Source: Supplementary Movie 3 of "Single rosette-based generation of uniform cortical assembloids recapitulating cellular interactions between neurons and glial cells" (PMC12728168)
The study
The authors build brain-like tissues from human pluripotent stem cells. Single rosettes (neural progenitor structures) are cut from early forebrain organoids, wrapped in Matrigel containing reelin-expressing neurons, then injected with stem-cell-derived astrocytes and microglia and grown to about day 80. They examine structure, cell types and neural activity.

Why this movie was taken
It is the wide-field ("bulk area") calcium recording of a cortical assembloid; another movie shows single cells. The tissue was loaded with the dye Fluo-4-AM (green, brighter when intracellular calcium rises) and filmed live on a confocal microscope with no external stimulation. The dye is not specific to one cell type. Single panel; scale bar 100 µm. The methods give 1 s intervals for 2 min, but the file has 180 frames and no printed clock, so the exact timing is unsure. Which stem cell line (H9 or one of three iPSC lines) is not stated.

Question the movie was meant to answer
Does the calcium signal change over time in the unstimulated tissue, and if so, how are the changes arranged in space and time across the field?

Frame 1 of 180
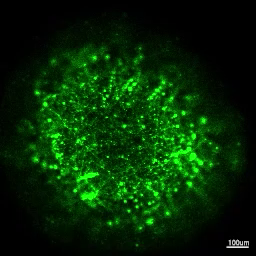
This cortical assembloid is a young, self-organised piece of human forebrain-like tissue. It was built from a single progenitor rosette, reelin-expressing neurons in the surrounding Matrigel, and added astrocytes and microglia. Its cells keep resting cytosolic calcium near 100 nM by pumping the ion out or into the ER. In neurons, firing opens voltage-gated channels and synaptic input can open NMDA receptors, so calcium jumps within a fraction of a second and decays over seconds. Astrocytes and progenitors usually release calcium from ER stores through IP3 receptors, giving slower rises that can spread through gap junctions or ATP. Fluo-4 reports all of these, so the recording asks whether unstimulated cells signal, and whether they do so alone, in groups or as waves.

At the start, calcium-dye signal is very uneven across the roughly 1 mm tissue. Many rounded, soma-sized cells are bright around an outer belt, some lined up in roughly radial rows, while the centre holds mainly fine puncta and thin threads, probably neurites or glial processes cut by the focal plane. A few elongated patches, up to about 100 µm long, are near saturation; they may be cell clusters or bundled processes with high calcium, or damaged, heavily loaded cells. One frame cannot separate activity from uneven dye uptake or depth; only change over time can.

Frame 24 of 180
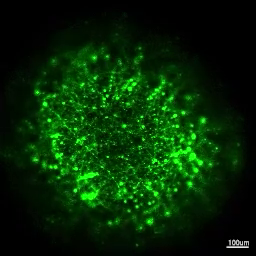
Most cells hold their calcium steady for roughly the first 20 frames, with no wave, shared flash or fast lone transient. The same somata in the outer belt and radial rows stay bright, so much of the initial unevenness probably reflects dye loading, depth or resting calcium, with pumps and leaks in balance. A few blurred cells and one streak near the lower rim dim by about 15-25% and recover within the first 17 frames; they could be slow local calcium changes, but video compression is still settling then.

From about frame 21 the tissue starts to change as a whole. By frame 24, core puncta and threads are about 6% brighter, while rim cells are about 7% dimmer and blurrier. Opposite changes starting together fit the focal plane beginning to shift through rounded tissue better than calcium release, and bleaching cannot brighten the core.

The elongated patches persist, which argues against brief transients there, though near saturation they could hide a further rise. If frames are roughly a second apart or slightly less, this covers about 15-23 s. A strong synchronous neuronal burst should have lifted many somata together and did not appear; single spikes or weak events in thin processes could still be missed.

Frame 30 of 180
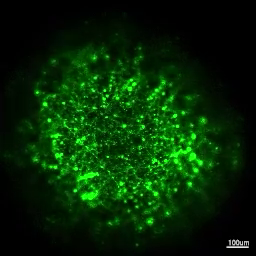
The assembloid changes quickly and as a whole, but probably not through calcium signalling. In only six frames, core puncta and threads, including a diagonal process running past the elongated patches, brighten by about 11%, while rim cells dim by about 11% and lose their sharp outlines. The same cells remain recognisable, and the elongated patches keep their shape and near-saturated level.

Core and rim change in step on every side of the tissue, without a lead site or a spreading front. A neuronal burst or astrocyte wave should raise calcium somewhere without blurring cells elsewhere. The simplest explanation is that rounded tissue shifted relative to the focal plane, bringing core processes into focus as the rim left it. A real rise in the core together with a fall at the rim cannot be excluded with a single-wavelength dye, but would need two opposite responses at the same moment.

At roughly 0.7-1 s per frame, this spans about 4-6 s. No soma shows a sharp rise and decay of its own, so spiking, if present, is sparse or weak here.

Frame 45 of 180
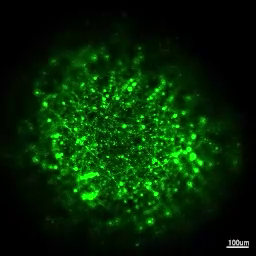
The assembloid's core and rim go on changing in opposite directions, then slow down, still without a clear calcium event. Core puncta and beaded threads gain about 5% and level off by about frame 38, while rim cells lose about 10% more. The diagonal process past the elongated patches now stands out along its length and stays so. A video refresh at the start of the interval adds crispness, but the brightening began before it, so a settling focal plane explains the threads better than compression or firing. They are probably neurites or glial processes holding dye at resting calcium.

No cell rises and decays, and no front crosses the tissue. These 15 frames add roughly 10-15 s, long enough to test for slower signals. In cultured astrocytes, calcium waves evoked mechanically travelled about 9-23 µm/s [PMC5640625], so one could have crossed 100 µm or more here. A strong wave in this plane is therefore unlikely, though local IP3-driven release in fine processes or brief, weak spikes could escape detection.

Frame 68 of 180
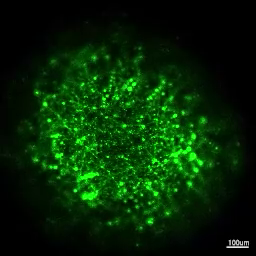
The assembloid's cells show no calcium event of their own in this interval, while the core-rim shift partly reverses. Rim cells brighten together by about 7%, mostly between frames 57 and 62, as core threads fade by about 3% and the diagonal process near the elongated patches loses some contrast. A change that runs backwards is not bleaching, and because core and rim again move in opposite directions, a small return of the focal plane fits better than many rim cells firing slowly. A video refresh within this step makes the rim look crisper as well.

No single soma rises and decays, and no front spreads from cell to cell. The recording now spans roughly 45-67 s. Large, frequent population bursts are therefore unlikely in this plane, but rarer bursts, sparse firing or small transients in fine processes remain possible. The elongated patches neither fade nor spread. Cells whose membranes were rupturing would probably lose dye, so intact, heavily loaded cells or already stable debris fit better than ongoing lysis, although near saturation a modest loss could be hidden.

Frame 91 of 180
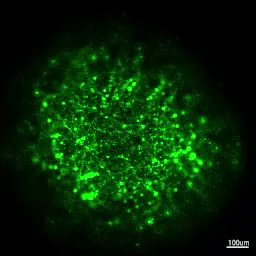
The assembloid's cells stay quiet one by one, while the core and rim drift as groups. Core threads dim by about 4% until roughly frame 82 and then recover, as rim cells hold steady and afterwards lose about 6%. The tissue is therefore sliding back towards the plane in which the core is sharp, and slow store-driven calcium changes in every core process at once would be a less simple explanation.

At the last moment, haze at the rim steps down and becomes grainier across unconnected cells. Its grain resembles the opening image, so a video refresh adds to that final step, but the slower drift began several frames before it.

No soma in the outer belt or radial rows rises and decays, and no front crosses the core, over roughly 60-90 s of recording. The brightest somata and elongated patches keep their level, which supports sustained high calcium or heavy dye loading in them. Large shared bursts should have shown; sparse spikes or local calcium release in thin processes remain untested.

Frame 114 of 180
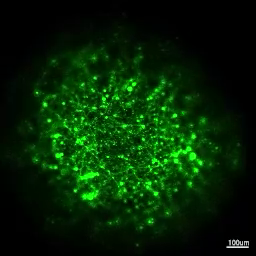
One belt cell may give the first real calcium signal. A dim, soma-sized cell just outside the bright belt, on the same side as the elongated patches, brightens by roughly a third in a single frame at frame 100. It loses about half of that gain within two frames and the rest over about six to ten, while the cell next to it stays flat. A fast rise with a slower decay is what voltage-gated calcium entry and clearance by pumps would produce, so a firing neuron is possible, although an astrocyte cannot be excluded. The cell is faint and the video compressed, so one event alone is weak evidence.

No other cell clearly joins it, and no front passes through the core. Elsewhere, core puncta and beaded processes brighten by about 7% while rim cells and haze fade by about 11%, with the diagonal process still traceable. Bleaching may contribute at the rim, but it cannot brighten the core, so drift of the focal plane remains the better explanation.

With roughly 75-113 s now covered, shared bursts in this plane are probably rare or weak.

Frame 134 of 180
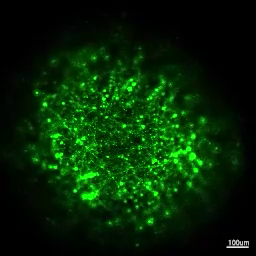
The assembloid's cells show no clear calcium transient, and the core-rim drift reverses again. Core puncta and threads dim by about 8% together, while rim cells regain about 6%. The diagonal process past the elongated patches loses a little contrast but stays traceable throughout. A thin link between two bright core somata also becomes fainter while both somata remain bright.

Calcium falling back to rest in these processes is possible, but no transient preceded it, and the simultaneous gain at the rim favours a slight focus or tissue shift. Thin neurites or glial processes would leave the focal plane before rounder somata do. Uniform bleaching would not brighten the rim.

The outer-belt cell that may have fired earlier stays at its baseline here, and no front crosses the core. With roughly 90-133 s covered, the tissue looks quiet at the population level in this plane; weak or sparse signalling remains untested.

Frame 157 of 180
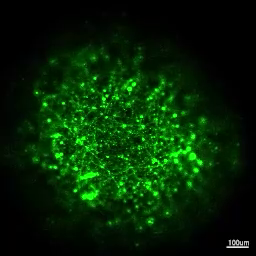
The outer-belt cell that flashed before probably signals again. In the last frame of this interval it brightens by about a third in one step, in the same soma-sized spot, while the neighbouring cell stays flat. A second abrupt rise in the same cell makes a compression fluke less likely than before and fits brief calcium entry, as in a sparsely firing neuron, though its decay is still to come.

The rest of the assembloid remains quiet as a population, with no shared flash and no front across the core. Core threads reach their faintest at about frame 140 and then recover by about 7%, while rim cells fade by about 7%. The diagonal process past the patches follows the core, softening slightly and then sharpening, without a travelling front along it. Spike-driven calcium entry would rise much faster than this, and opposite changes at the rim again point to a small focus or tissue shift. A slow store-driven rise in a glial process remains possible but less likely.

With roughly 104-156 s covered, strong shared bursts look absent in this plane.

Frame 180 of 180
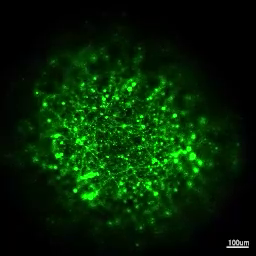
A large lobed soma or small cell cluster near the lower rim, about 30 µm across, abruptly loses its signal. It holds steady until frame 170, drops by about 40% in the next single frame, and falls below half within ten frames, leaving a faint remnant. Neighbouring cells do not drop with it, so bleaching or focus drift cannot explain it. No rise precedes it, and calcium clearance by pumps would normally be slower. Sudden membrane rupture with dye loss is a good guess: tissue beside it brightens by about 6% for around five frames, as escaping dye might, but the change is small. A loose cell moving out of the plane is the main alternative.

The outer-belt cell that had just brightened returns to baseline over about eight frames, completing a fast-rise, slow-decay transient.

Elsewhere, core threads brighten by about 5% and rim cells fade by about 6%, with a crossing process near the patches becoming more distinct; focus drift explains these best. Across about 2-3 minutes, no strong synchronous burst or wave appeared in this plane.

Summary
In this assembloid, calcium pumps and ER uptake hold cytosolic calcium low. Neuronal firing would raise it quickly through voltage-gated channels, while astrocytes or progenitors would raise it more slowly from ER stores. Fluo-4 reports all of these, along with differences in dye loading, and in brain slices it can load glia preferentially [PMC11727817].

Assuming 0.7-1 s per frame, cells held nearly steady for the first 20 frames. Between frames 21 and about 38, core puncta and threads then brightened by about a fifth while rim cells dimmed by about a quarter and blurred. Core and rim kept drifting in opposite directions, partly reversing around frames 57-62 and 114-140. Because both change together on all sides, drift through the focal plane explains this best, with some bleaching possible.

Two local events stand out. One dim cell outside the belt brightened by about a third in a single frame and decayed, at frame 100 (about 66-99 s) and again at frame 157 (about 104-156 s). A large lower-rim soma or cluster lost about 40% of its signal in one frame, at frame 171 (about 114-170 s). The elongated patches stayed near saturation.

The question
Partly. The dye signal changes without stimulation, but most of the change is a slow, tissue-wide exchange between core and rim that probably reflects focus rather than calcium (frames 24, 31, 45, 134 and 180). I saw no synchronous burst, travelling wave or repeated flashing across the field. The best candidate for spontaneous calcium signalling is a single belt cell with two isolated transients (frames 100 and 157), so any activity resolved here is sparse and local. The authors describe calcium surges in neurons throughout the tissue; this small, compressed file does not show them clearly. Among about 200 local traces, an added brief rise of 30% would have been found in about three quarters of the unsaturated spots, but rises of 20% or less were mostly missed. Per-cell traces from the original data could reveal weaker events.

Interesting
1. Some belt somata line up in roughly radial rows (frames 1 and 180). They could be neurons arranged along radial glial fibres, or cells lining a tissue fold. The rows are clear; their identity is a guess. Staining the same tissue for radial glial and neuronal markers, with live tracking over hours, would test it.

2. The core holds mainly puncta and beaded threads, with few bright somata. This could be a neurite-rich zone whose beads are axonal varicosities, but poor dye penetration or degenerating processes could look similar. I am moderately sure of the pattern and unsure of its cause. Cleared-tissue staining for axonal, synaptic, astrocyte and cell-death markers would separate these.

3. The lower-rim soma or cluster loses its signal between frames 170 and 171 while its neighbours hold theirs, and nearby tissue brightens slightly. It may have ruptured and spilled dye, or moved out of the plane. The sudden loss is certain; rupture is a guess. A death dye and a calcium-insensitive co-label, imaged in a z-stack, would decide.

4. The belt cell with two transients could be a sparsely firing neuron or an astrocyte. My confidence that these are calcium signals is moderate, because the cell is faint. Faster uncompressed imaging with tetrodotoxin would show whether spikes drive them.

